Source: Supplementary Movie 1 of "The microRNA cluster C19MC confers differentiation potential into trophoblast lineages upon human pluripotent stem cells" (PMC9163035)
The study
The authors try to derive trophoblast stem-like cells from naïve and primed human embryonic stem cells, compare them with established human trophoblast stem (hTS) cells in growth and differentiation, and examine the role of a primate-specific microRNA cluster, C19MC.

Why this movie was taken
It is one of three matching movies of different cell types in the same medium; this one shows the reference line, hTS#1, genetically unmodified. Cells were seeded at low density on collagen IV in EVT medium, used to induce extravillous cytotrophoblast (EVT)-like cells; it contains NRG1, the inhibitors A83-01 and Y-27632, and 2% Matrigel. In the protocol the medium is replaced on day 3, without NRG1 and with 0.5% Matrigel. Single panel, phase contrast, no fluorescent marker. The printed clock gives time after seeding, 24 to 120 h; about one distinct image per hour (inferred from the frame count). Scale bar 300 µm.

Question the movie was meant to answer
How do the number, shape, arrangement and movement of the cells behave over four days in EVT medium?

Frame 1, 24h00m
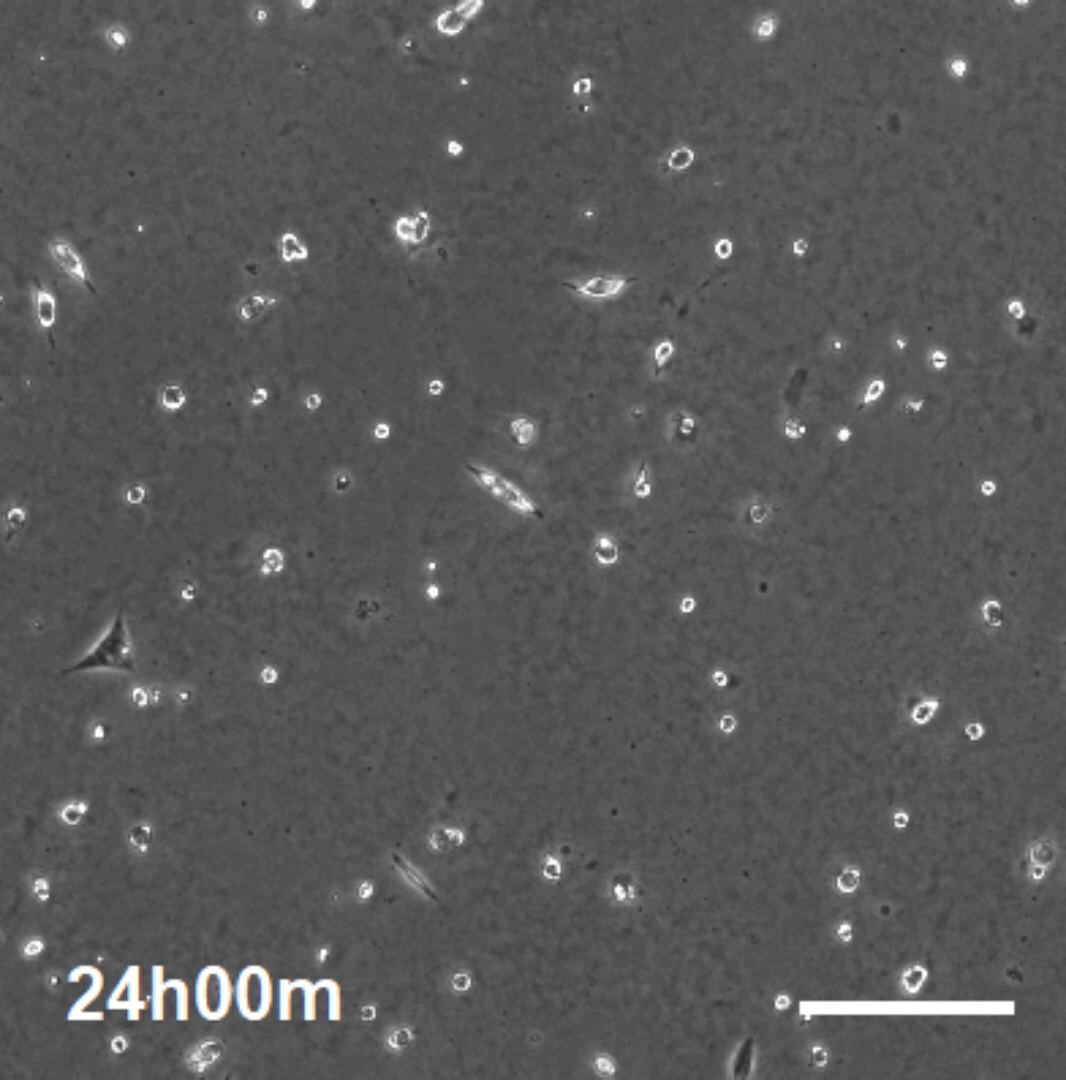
Human trophoblast stem cells are the self-renewing progenitors of the early placenta, and in this culture they are being pushed toward the extravillous fate, whose cells leave the placental villi and invade the uterine wall. NRG1 signals through ERBB receptors, A83-01 blocks TGF-β-family receptors, and Y-27632 inhibits ROCK, lowering contractility and helping isolated cells survive. Collagen IV and dilute Matrigel supply ligands for integrin adhesion. In other hTS work, these cues turn compact epithelial colonies into separate, spindle-shaped, HLA-G-positive cells. With no marker here, only number, shape, arrangement and movement can be judged, and this unmodified line sets the reference for the matching movies.

One day after seeding, the population is sparse and mostly unspread. Most cells are single, rounded and phase-bright, so they are probably weakly attached or dying; the smallest bright bodies may be dead cells or fragments. A minority have gripped the matrix: several are spindles with tapered ends, the longest around 130 µm, and one has flattened into a dark triangle. A few touch in pairs, but no epithelial colony exists. Elongation at this stage could be early EVT-like change or simply spreading under ROCK inhibition, and a single frame cannot show movement or division.

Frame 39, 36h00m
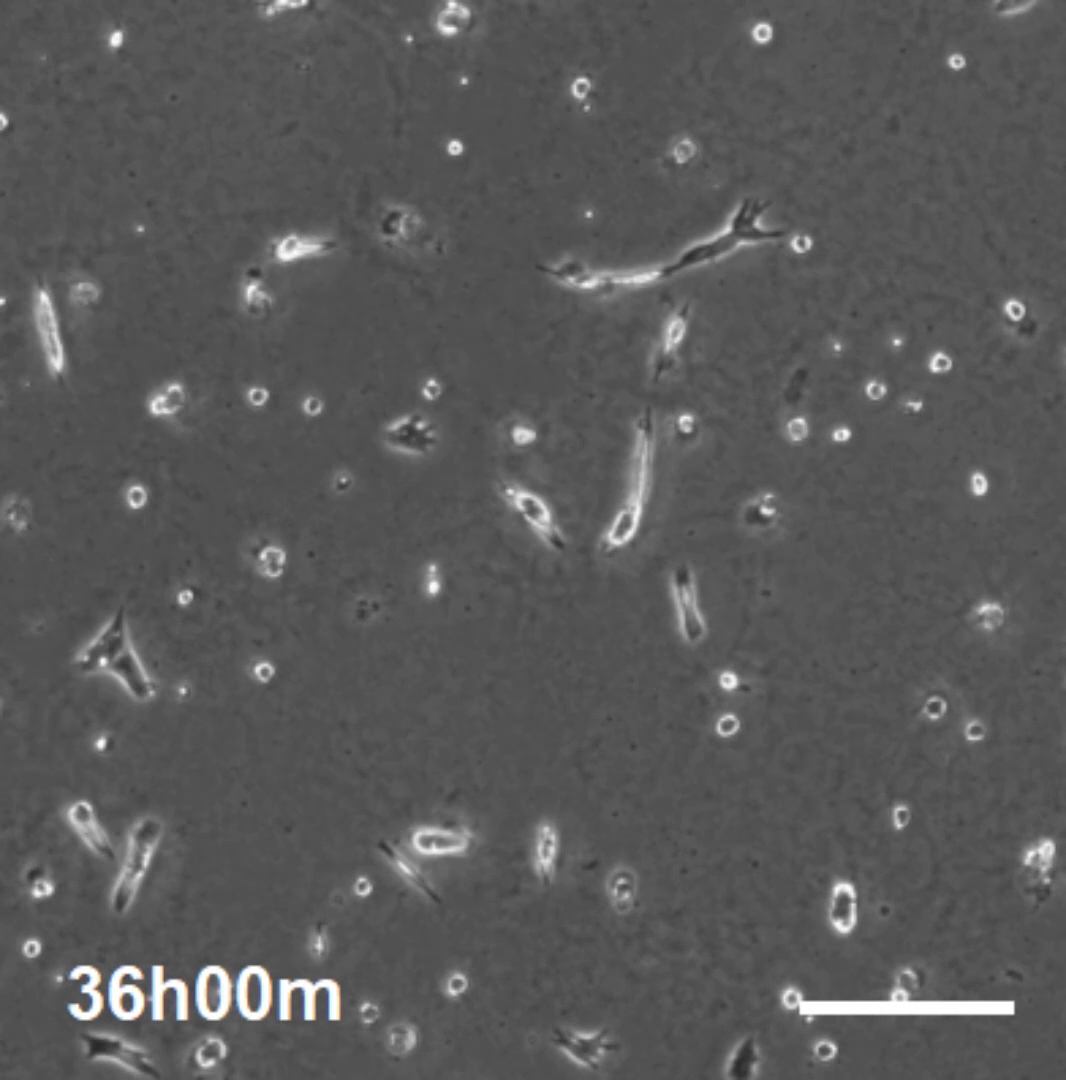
The surviving cells are now gripping the matrix and polarising, and this happens cell by cell rather than all at once. Several rounded, bright cells became spindles at different times, one by 28 h and another not until 32 h, so my earlier reading of bright cells as weakly attached or dying was too pessimistic for some of them. Many small bright bodies stay unchanged and are probably dead or never attached.

Spreading is reversible: the longest spindle of the first frame drew in, rounded by 28 h and re-extended without visibly yielding two daughters. Probably integrin engagement drives actin protrusion, while ROCK inhibition weakens retraction and favours long extensions.

Contacts are forming too. The upper spindle lengthened by 28 h, then a newly spread neighbour met its tip, making an end-to-end chain about 350 µm long; a second pair aligned similarly. Contact is thus mostly tip to tip, not colony-like. I see no clear division, so the fuller field mainly reflects spreading. Shape alone cannot confirm EVT identity.

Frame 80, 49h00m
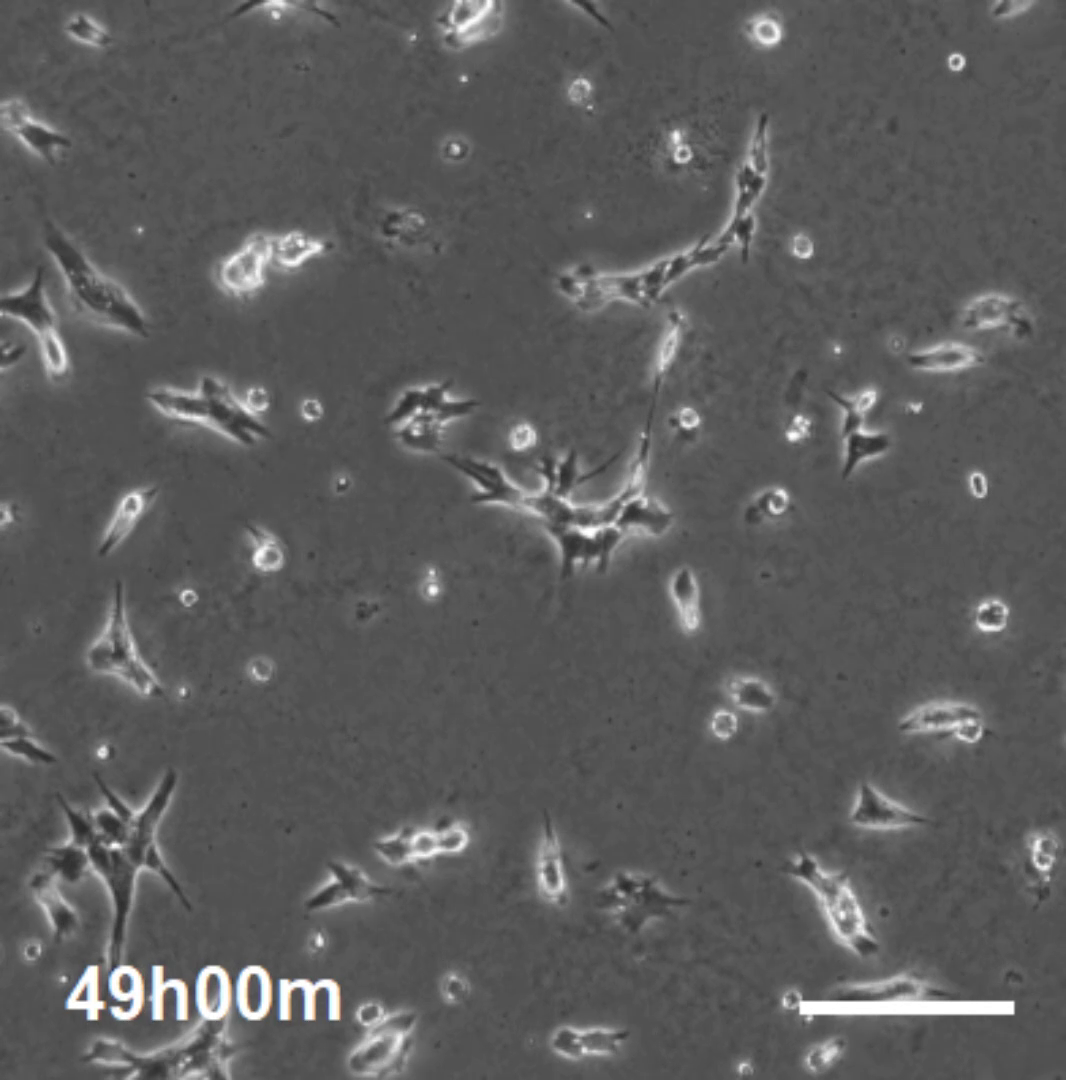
The attached cells are moving from isolated bipolar spindles to multipolar, flatter cells that link into small open networks. They meet mainly by extending processes, since many cell bodies barely shift. The two central spindles branched by 40 h, touched by 42 h and then broadened around their junction, while a thin process about 150 µm long came to connect them with the spindle above. The lower-left pair met sooner, by 38 h, and became a star-shaped cluster with long arms. Under ROCK inhibition, Rac-driven protrusion probably outweighs contractile retraction. The cells' gaps and free arms argue against a compact colony, although adhesion between them remains.

Several small, bright cells spread only after 40 h, so I was too quick to call so many of them dead or unable to attach. Another rounded cell broke into granular fragments by 49 h, probably dying. Late attachment explains much of the fuller field; division may contribute, but I cannot identify one clearly.

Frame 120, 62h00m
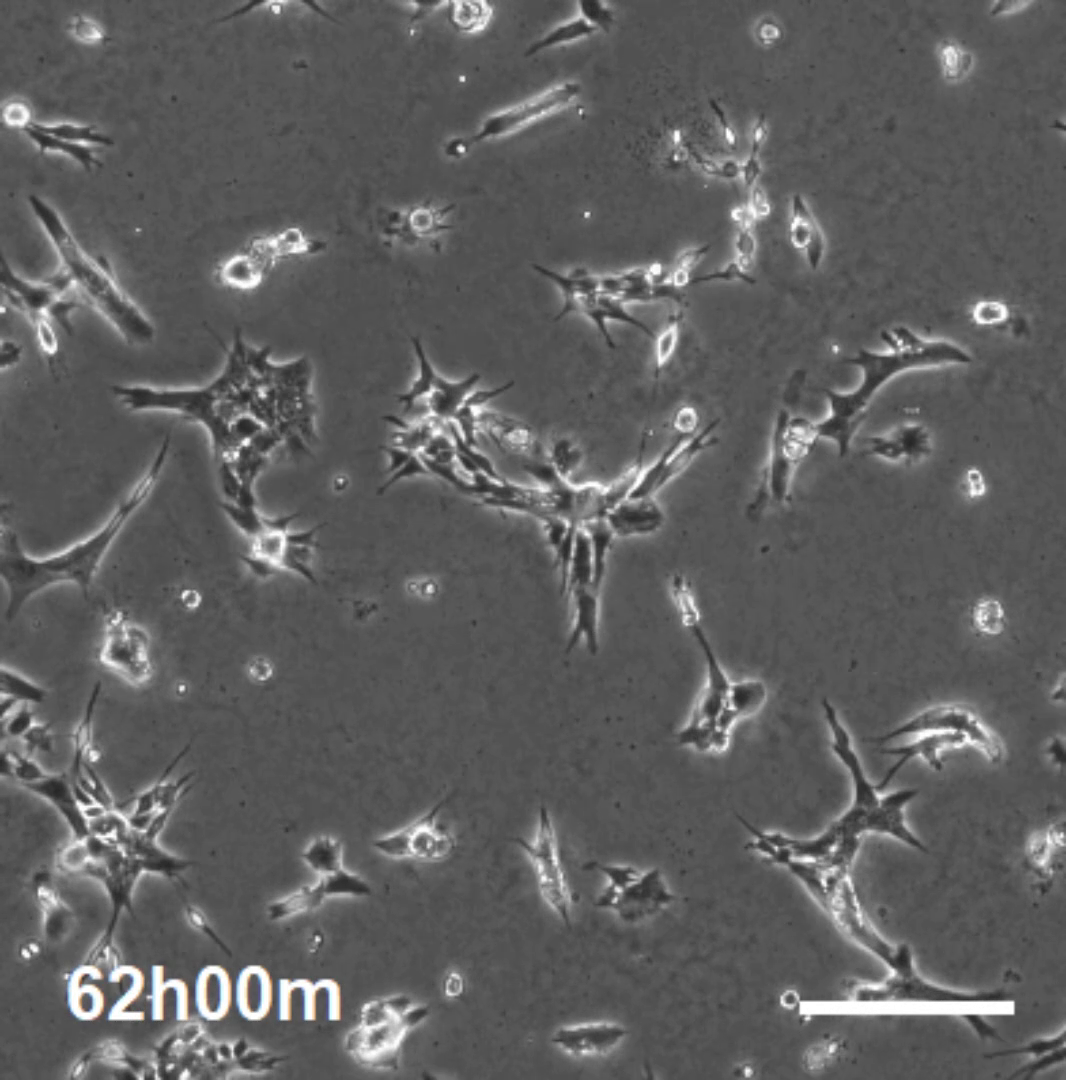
The cells are consolidating into fewer, larger multicellular islands, while their thinner links prove temporary and the first divisions appear. Left of the central network, two spindles took in two rounded neighbours, one spreading at 51–52 h and one by 56 h, and flattened into a spiky, granular sheet by 57 h. A lone cell below rounded up at 57 h, re-extended and reached the sheet by 60 h. Three cells or small groups at lower right linked by 59 h into an open structure nearly 500 µm long. Cadherin-type adhesion probably holds the broad contacts, whereas the bridge to the upper spindle was lost by 53 h and the long upper chain split at 51 h, its halves touching again by 58–60 h as the upper one turned bright and beaded.

Two cells probably divided. One near the left edge was a tight pair at 53 h and two flat cells at 54 h; one in the upper chain was a ball at 60 h and two balls at 61 h. Proliferation therefore joins recruitment and continued spreading: one spindle grew from about 120 to 300 µm and branched. Another drew in and turned granular, probably detaching or dying.

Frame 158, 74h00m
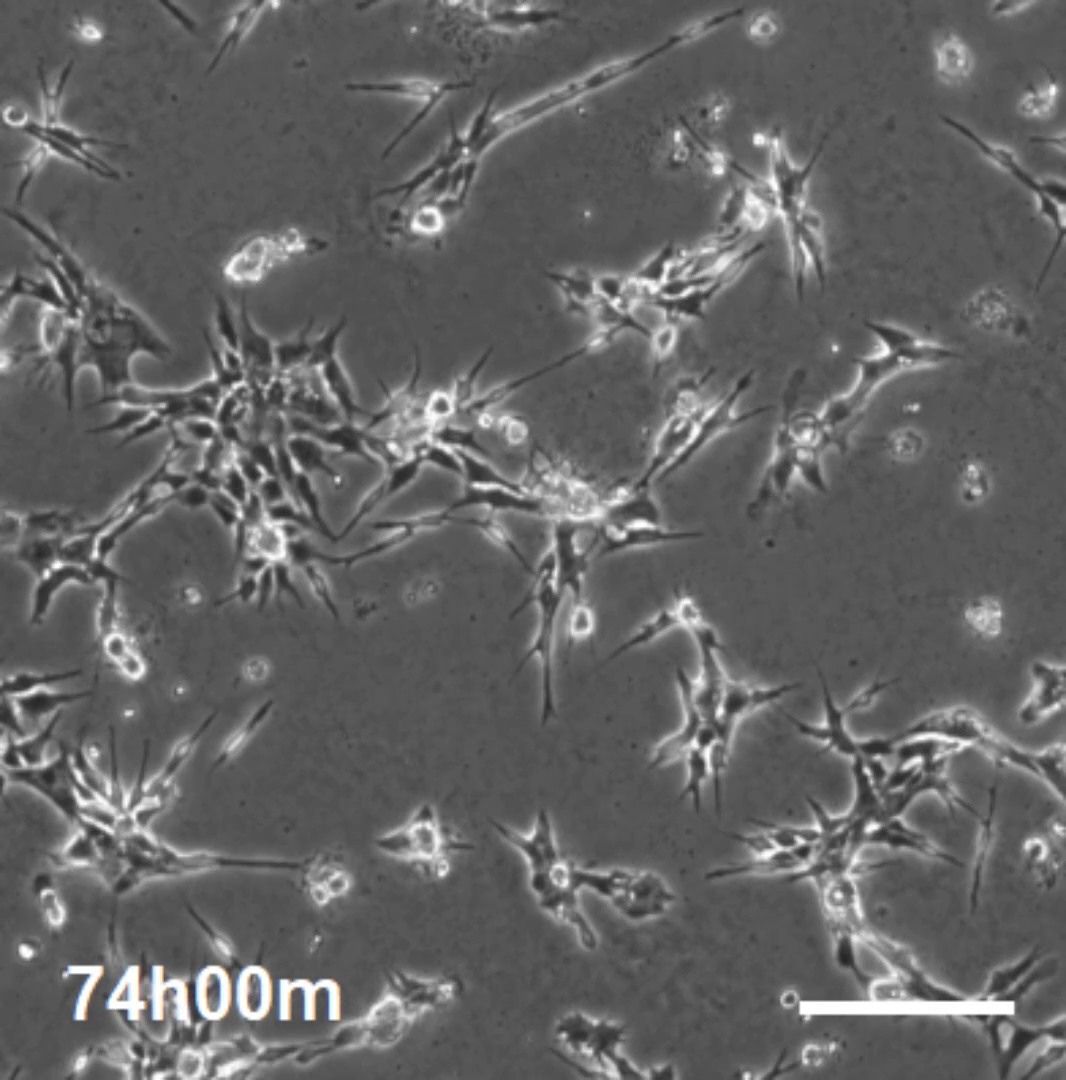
The islands are loosening internally while growing outward and merging, much like a partial epithelial-to-mesenchymal shift. The left-hand sheet shows only a few distinct bodies at 62 h but about a dozen dark, tapered cells by 66 h, and many more by 74 h. Four hours is too short for division to explain that first rise, so loosening probably exposed cells already packed in the sheet. Weaker cell–cell adhesion with Rac-driven protrusion could explain this, probably as part of the EVT programme. It began before the nominal day 3 medium change, so NRG1 withdrawal is unlikely to have triggered it.

Division adds to it: a cell at the lower-right island rounds into a bright pair at 68 h and re-spreads as two arms. The sheet meets the central network by 67–68 h. A spindle stretches from that network at 68 h and bridges to the upper group by about 72 h, while the upper group's beaded end re-spreads and rejoins by 68–70 h. By 72 h one spindle has pulled free of the lower-left cluster. The uppermost bundle roughly doubles to about 400 µm. Meanwhile, the central junction becomes bright and granular, through piling up or local death, and one small lower group collapses into rounded remnants.

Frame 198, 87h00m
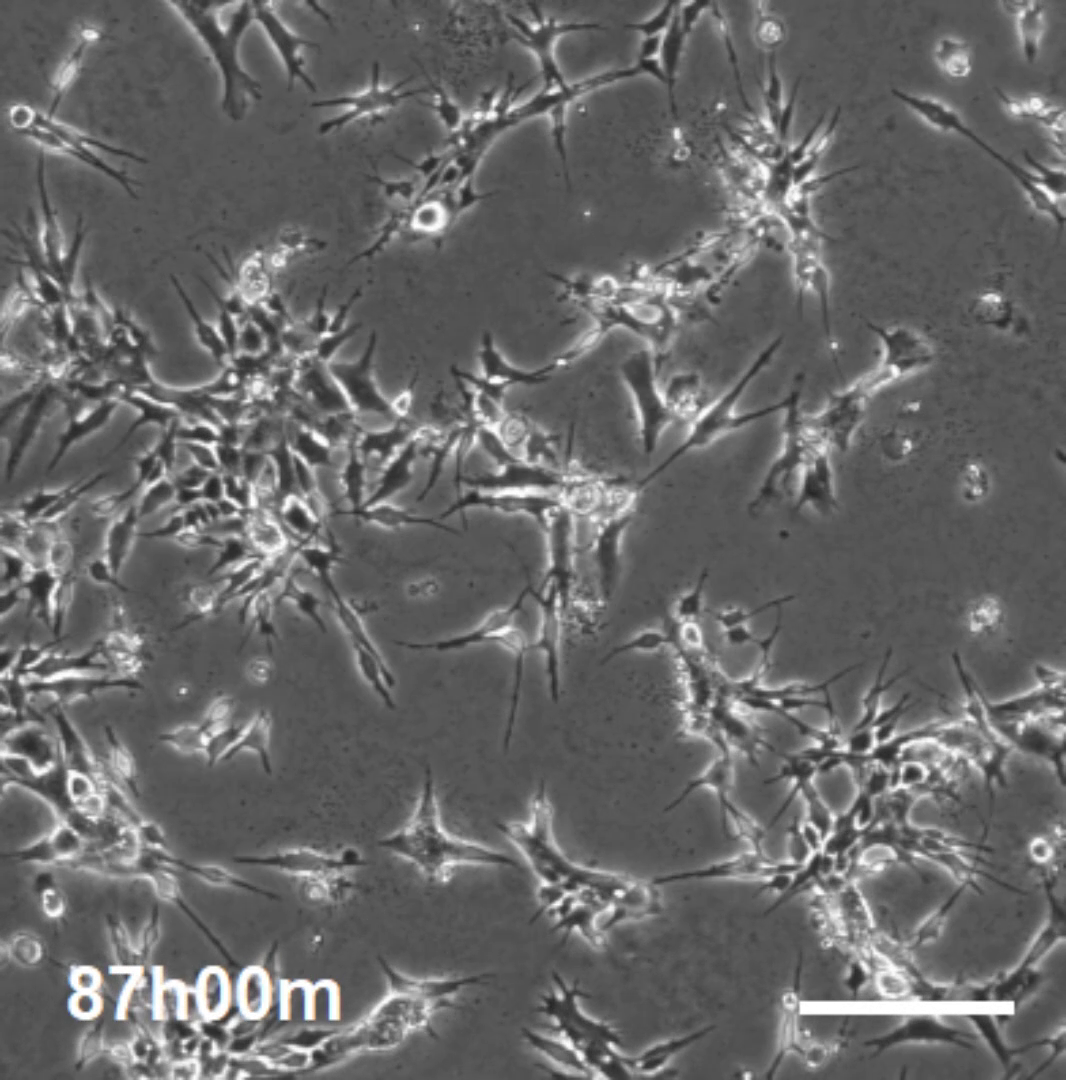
The trophoblast population is growing, dying locally and streaming out of its islands at once. Divisions are now plain: a cell at lower right rounds at 77 h and two bodies lie side by side at 78 h, and one at the upper group's edge rounds at 83 h and yields two cells by 86 h. The clearest is the lone spindle near the lower-left cluster, which becomes a ball at 84 h, a doublet at 85 h and flat cells at 86 h. Two or three spindles free of that cluster by 83 h sit beside it, and all form a small free group by 87 h.

From 76 h several cells of the upper group round into smooth balls, stay round for hours and then break into granules by 80–84 h, and debris collects beside the lower central group. This persistence and fragmentation suggests death, not mitosis. In placental explants NRG1 suppresses trophoblast apoptosis (PMC4712818), so the scheduled NRG1 withdrawal could contribute, though some cells died earlier.

Several aligned cells push out of the left island as a strand whose tip advances about 140 µm in 13 h. The two lower-right islands interlock, and the upper bundle first draws back its tip, then branches.

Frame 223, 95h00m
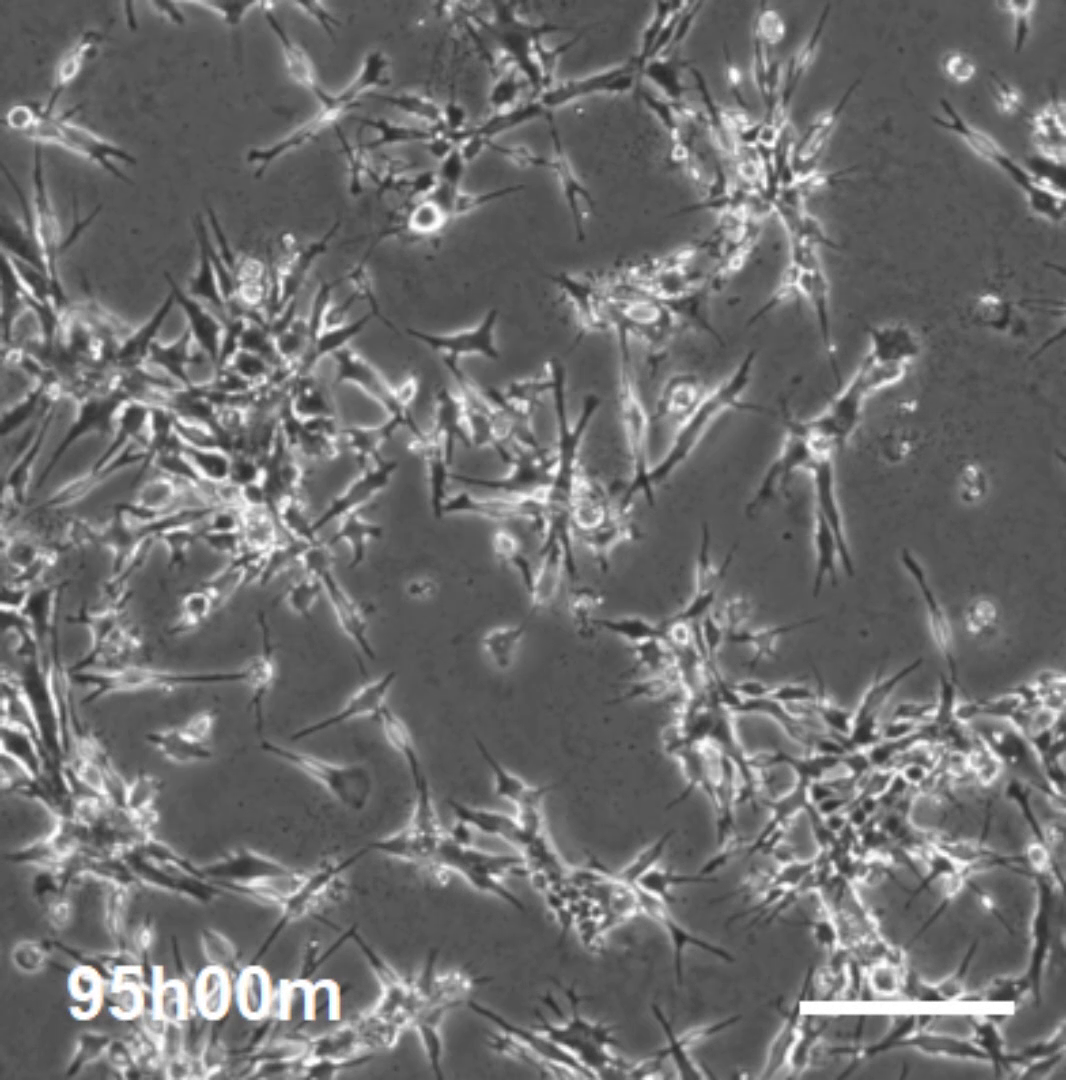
The trophoblast cells are increasingly migrating as individuals, exchanging partners faster than their islands rearrange. A spindle leaves the lower central network, shifts its body about 100 µm in 4 h and touches the left island's strand at 90–91 h. The strand itself speeds up, its tip advancing about 20 µm/h from 87 to 91 h, nearly twice its earlier average. By 95 h its outer cells have separated from its base and reached the cells below, which had themselves joined into one island. The strand was therefore a transient stream rather than a stable column.

Another cell, from the side of the small free group where the divided spindle had re-spread, slips out around 92–93 h and is alone by 94 h. It carries a broad leading lamella and a narrow tail pointing back toward the group. That front–rear polarity suggests true crawling, probably through Rac-driven protrusion and integrin traction, with cell–cell adhesion weak enough to release it.

Proliferation continues alongside this dispersal. In the upper bundle a cell is round at 88–89 h and extra flat bodies lie there by 90 h, probably a division, and the left and lower-right islands remain dense despite losing cells from their edges.

